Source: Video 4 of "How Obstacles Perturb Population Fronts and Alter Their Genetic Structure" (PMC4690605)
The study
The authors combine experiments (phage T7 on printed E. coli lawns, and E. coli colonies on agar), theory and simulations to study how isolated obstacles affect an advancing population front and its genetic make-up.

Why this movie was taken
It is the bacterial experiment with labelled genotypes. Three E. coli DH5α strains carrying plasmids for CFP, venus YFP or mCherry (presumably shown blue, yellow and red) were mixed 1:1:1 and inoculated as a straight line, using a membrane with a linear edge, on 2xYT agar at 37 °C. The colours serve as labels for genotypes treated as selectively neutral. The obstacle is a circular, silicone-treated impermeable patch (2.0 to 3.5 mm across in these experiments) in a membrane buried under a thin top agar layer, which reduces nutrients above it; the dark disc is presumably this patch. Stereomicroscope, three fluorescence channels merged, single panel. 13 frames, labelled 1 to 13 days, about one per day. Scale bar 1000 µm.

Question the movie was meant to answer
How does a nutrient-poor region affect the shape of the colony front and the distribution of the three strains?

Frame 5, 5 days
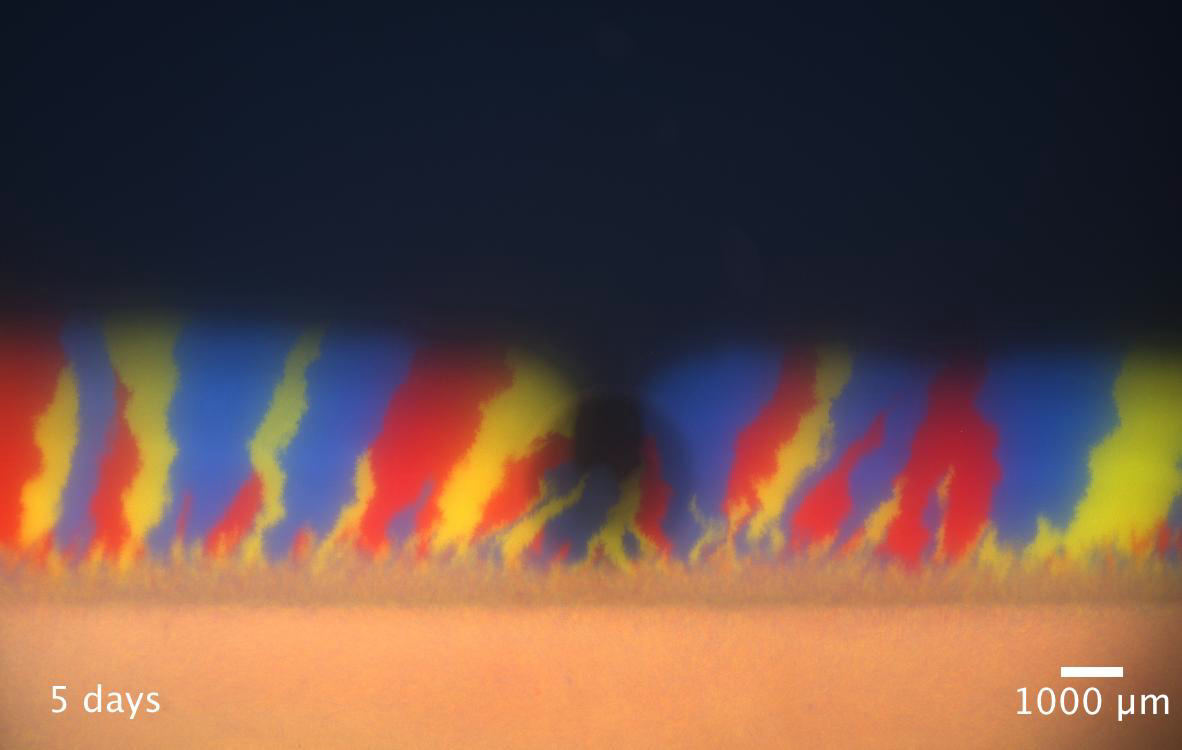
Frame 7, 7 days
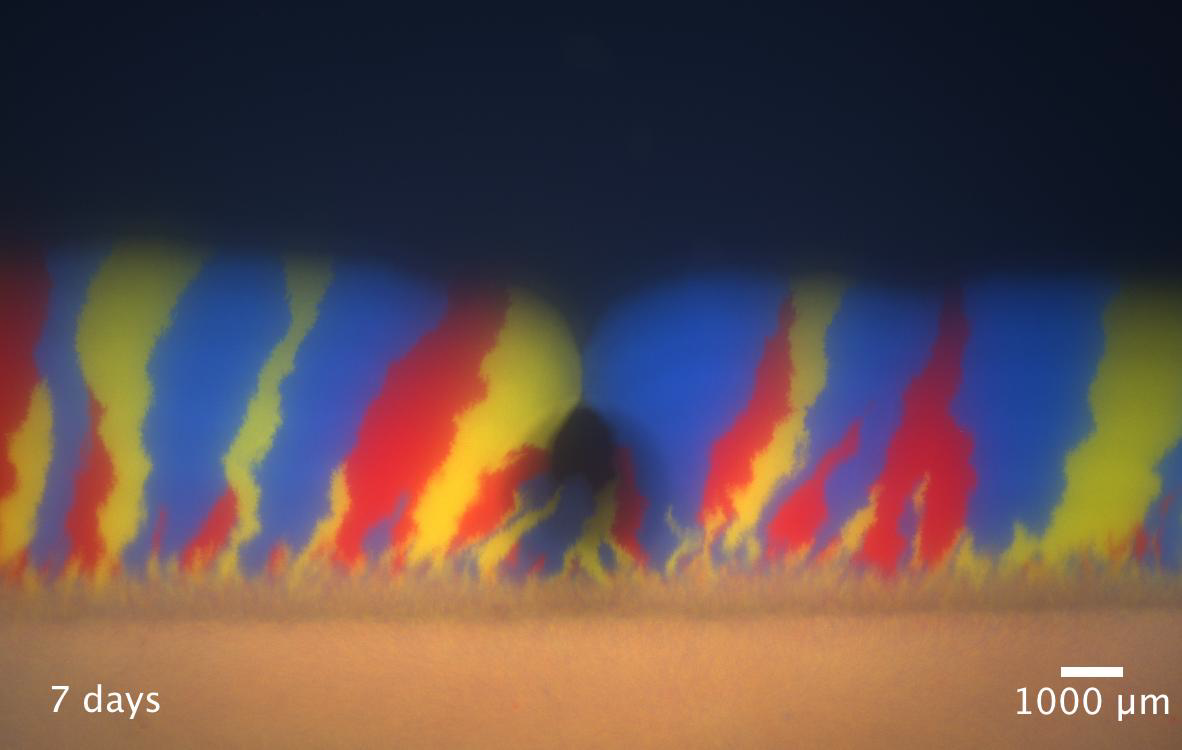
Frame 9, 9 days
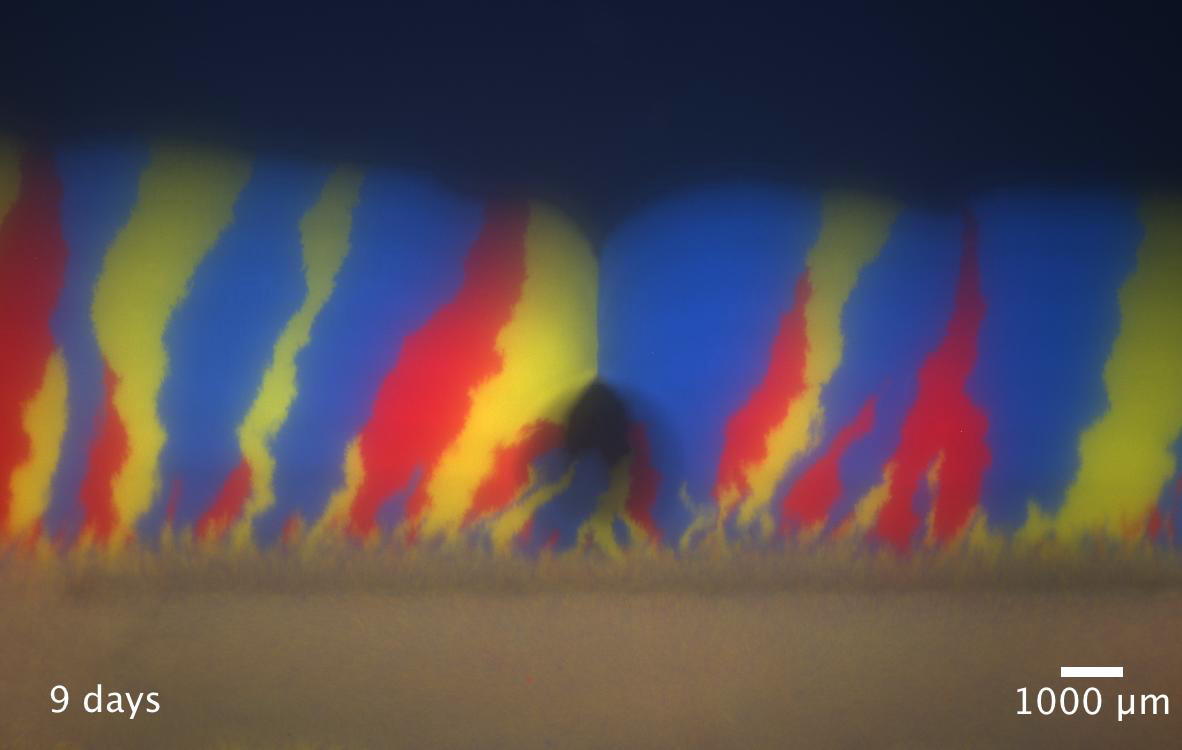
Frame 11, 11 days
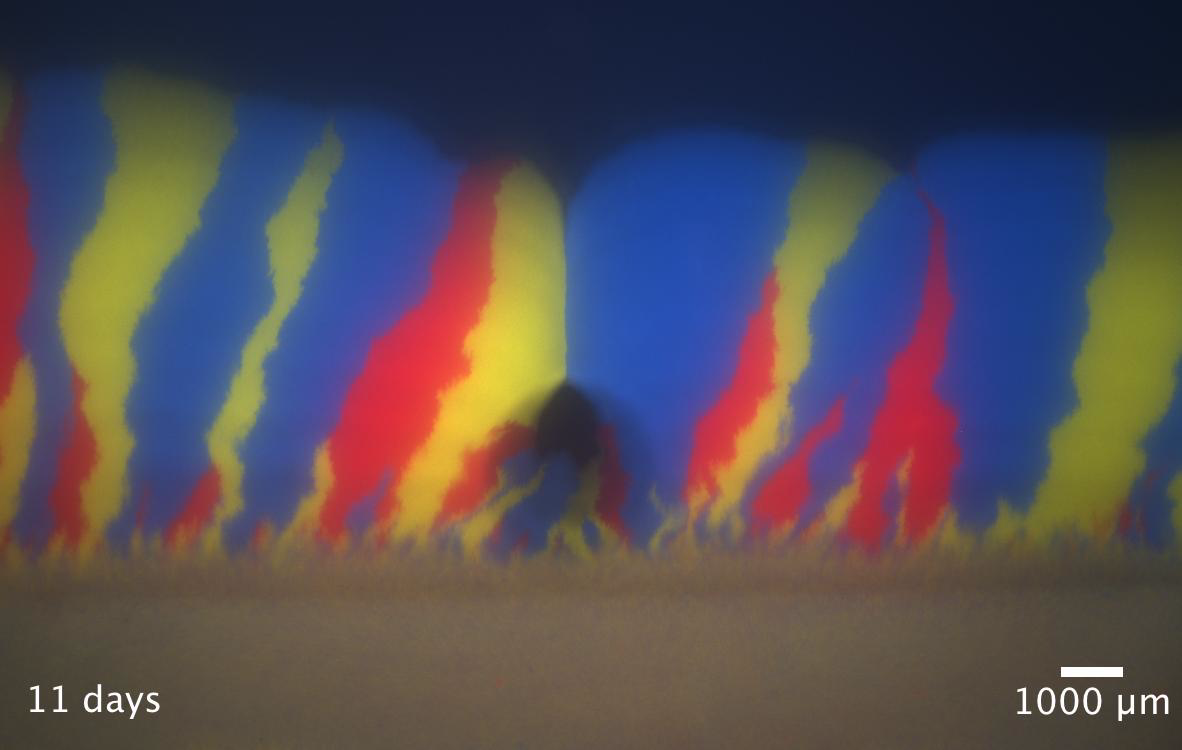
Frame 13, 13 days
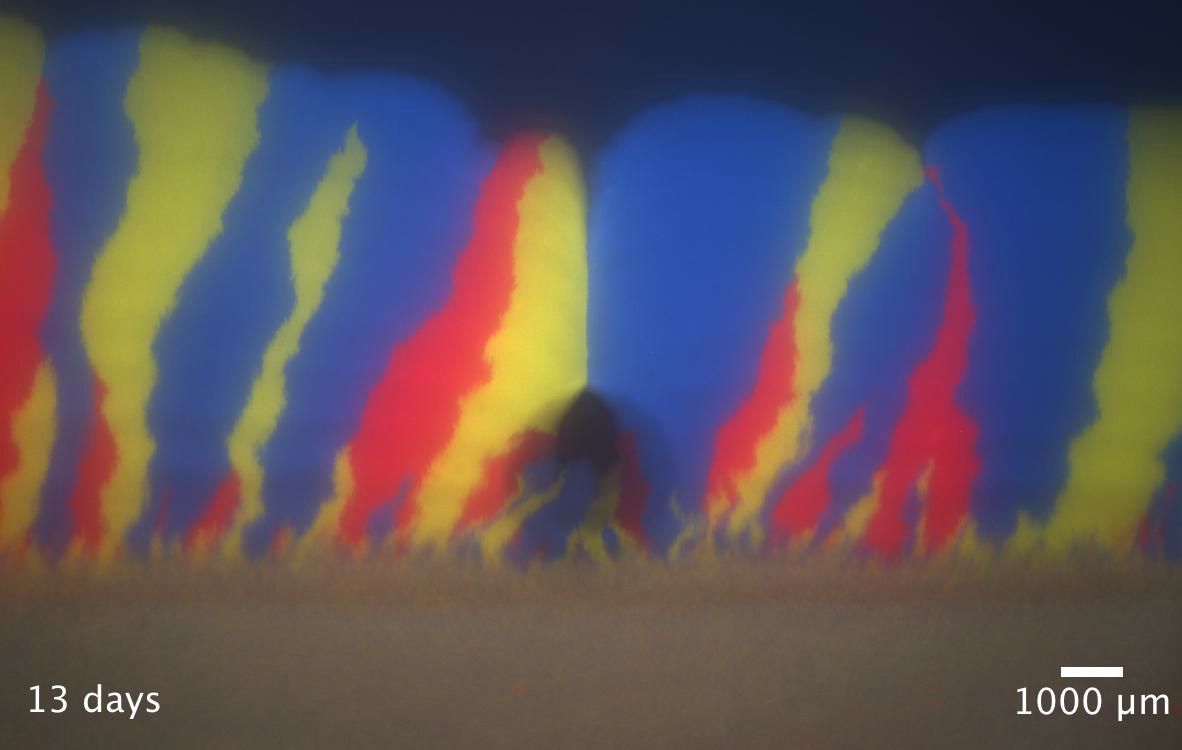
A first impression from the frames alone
The obstacle's dent does not heal and is carried along with the front. Seen: the cusp lies about 1.1 to 1.2 mm behind the CFP crest at day 9 and still about 1.3 to 1.5 mm behind it at days 11 and 13, although the front has moved well past the patch. Established: a front moving locally outward at one constant speed should flatten such a dent. Inference: cells in the cleft are slowed, probably because both lobes draw down the same nutrients. Physical compression, drying, or colony-wide slowing that simply freezes the shape could contribute. The movie shows the failure to heal but not its cause.

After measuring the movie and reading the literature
Colony dent behind a poor patch persists
In one E. coli colony that grew around a nutrient-poor disc, the notch in its edge stayed about a millimetre deep for six days and three millimetres of further growth, because the very bottom of the notch advanced more slowly than the edge beside it; why it did so was not tested.

When a population flows round an obstacle its halves meet behind it in a notch. If every part of the edge advances equally fast, the notch fills in, its depth falling as one over distance. The source paper shows this for phage and models. The first reader noted that the notch in the one E. coli movie does not.

What cannot be shown comes first. There is one colony, no patch-free colony, and no measure of nutrient, so the cause is untested.

The dent is real. With frames registered on the frozen sectors, it lies 0.97-1.36 mm behind the CFP crest on day 7 and 0.85-1.68 mm on day 13, depending on threshold, over about 3 mm of growth in which the paper's formula halves. Depth against the front at +/-3 mm rises in 5 of 5 threshold choices; against the CFP crest it rises in 3 and falls 8-12% in 2. Against the lagging YFP shoulder it falls in 3 of 5. The cleft is already 2-3 times deeper than the formula on day 7, so only the trend is informative.

A model-free test asks how far tomorrow's edge lies from today's colony. At the cusp this is less than at the CFP crest in 7 of 7 intervals at three thresholds and 6 of 6 at two more, but the ratio ranges from 0.26 to 0.89 with threshold. The phage and Eden movies give 0.95-1.02 in 5 of 5 pairs each, though they lack this movie's blur. The cusp itself moved 3 mm, so the shape is not frozen.

Screening of the hollow by the lobes, known from diffusion-limited growth, is my leading guess at 45%. The front halves its speed, and a patch-free dent on the right deepens from 0.42 to 1.00 mm before easing to 0.85. Several results speak against it: a left dent shows no trend, and the YFP flank of the cleft is not slowed although the CFP flank is. A diffusible inhibitor, thin-edge optics and unequal strain speeds remain live.

Fig 4B prints the cleft at day 10, and the legend says something differs where sectors meet, but about boundary straightness. In the passages read, no indent is measured for bacteria. The nearest later paper opened again has kinks heal. What is left as new is a measured exception in one colony, of a known physical kind. It needs replicate colonies on rich and poor agar.

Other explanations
Diffusible self-inhibitor or waste between facing fronts (15%): PMC10978900 reports inhibition between clonal E. coli colonies that it argues is not nutrient depletion, and deformed facing fronts in non-flagellated species. Same prediction for the cusp; the lobes touch along the seam, which excludes only strong inhibition; also does not explain the unslowed YFP flank.
Thin, dim, blurred cleft (15%): ratio runs from 0.26 to 0.89 with threshold, and the slow zone is only about 14 px wide. Slowness survives all five thresholds, so optics may exaggerate it; but neither control movie has the same blur, so a purely optical effect is not fully excluded.
Unequal strain speeds (15%): YFP crest is slower than CFP in 4 of 7 intervals, equal in 1, faster in 2, so the YFP lobe's lag adds to the depth measured from the CFP crest. Against: the CFP inner flank itself slows, and the leftmost YFP sector leads the front by eye.
Mechanical jamming, line tension or drying (5%): line tension would fill the dent; the others are untested. Plates were incubated humid.
Nutrient-poor halo beyond the disc (5%): may set the large day-7 depth; untested.
Colony-wide slowing alone: rejected, because ratios are taken within each interval and depth against distance.

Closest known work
Nearest: PMC4690605 (source, opened): same movie; predicts healing and plots it for phage and model. Left as new: the measured depth and local-speed test for its one E. coli colony.
PMC8526172 (opened, passages): obstacle kinks heal as w^2/2d in individual-based and least-time models. Same geometry, opposite outcome.
PMC5902472 (opened, passages): diffusion-limited growth with screening and colony repulsion; no obstacle dent.
PMC10978900 (opened, passages): intra-strain inhibition between separate colonies; rival mechanism.
PMC12919227 (opened, passages): depletion slows dense nonmotile colonies; relevant to overall slowing only, assumes no growth instability.
PMC11209841 (growth instabilities in colonies): could not be opened; a lead that might already hold this.

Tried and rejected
Steady deepening behind the CFP crest rejected: 3 of 5 thresholds rise, 2 fall. A general rule that all concavities deepen rejected: 1 of 2 patch-free dents. The slow-advance window at x 900-940 is fixed and lies on the moving right dent only in the last intervals (12/26, 16/21, 13/16 px), so earlier values from it are not used. Summed-channel threshold followed background glow. Checks failed on empty columns; fixed in 26. S1 indents before frame 65 locked onto the obstacle; the S1 Huygens check uses frames 60-73. The S5 indent does not keep falling: 0.52r to 0.22r, then 0.24-0.26r, probably front roughness because I took the lowest point; so S5 supports healing early and by its speed test, not by late depth. Drift, rotation and frozen shape rejected.

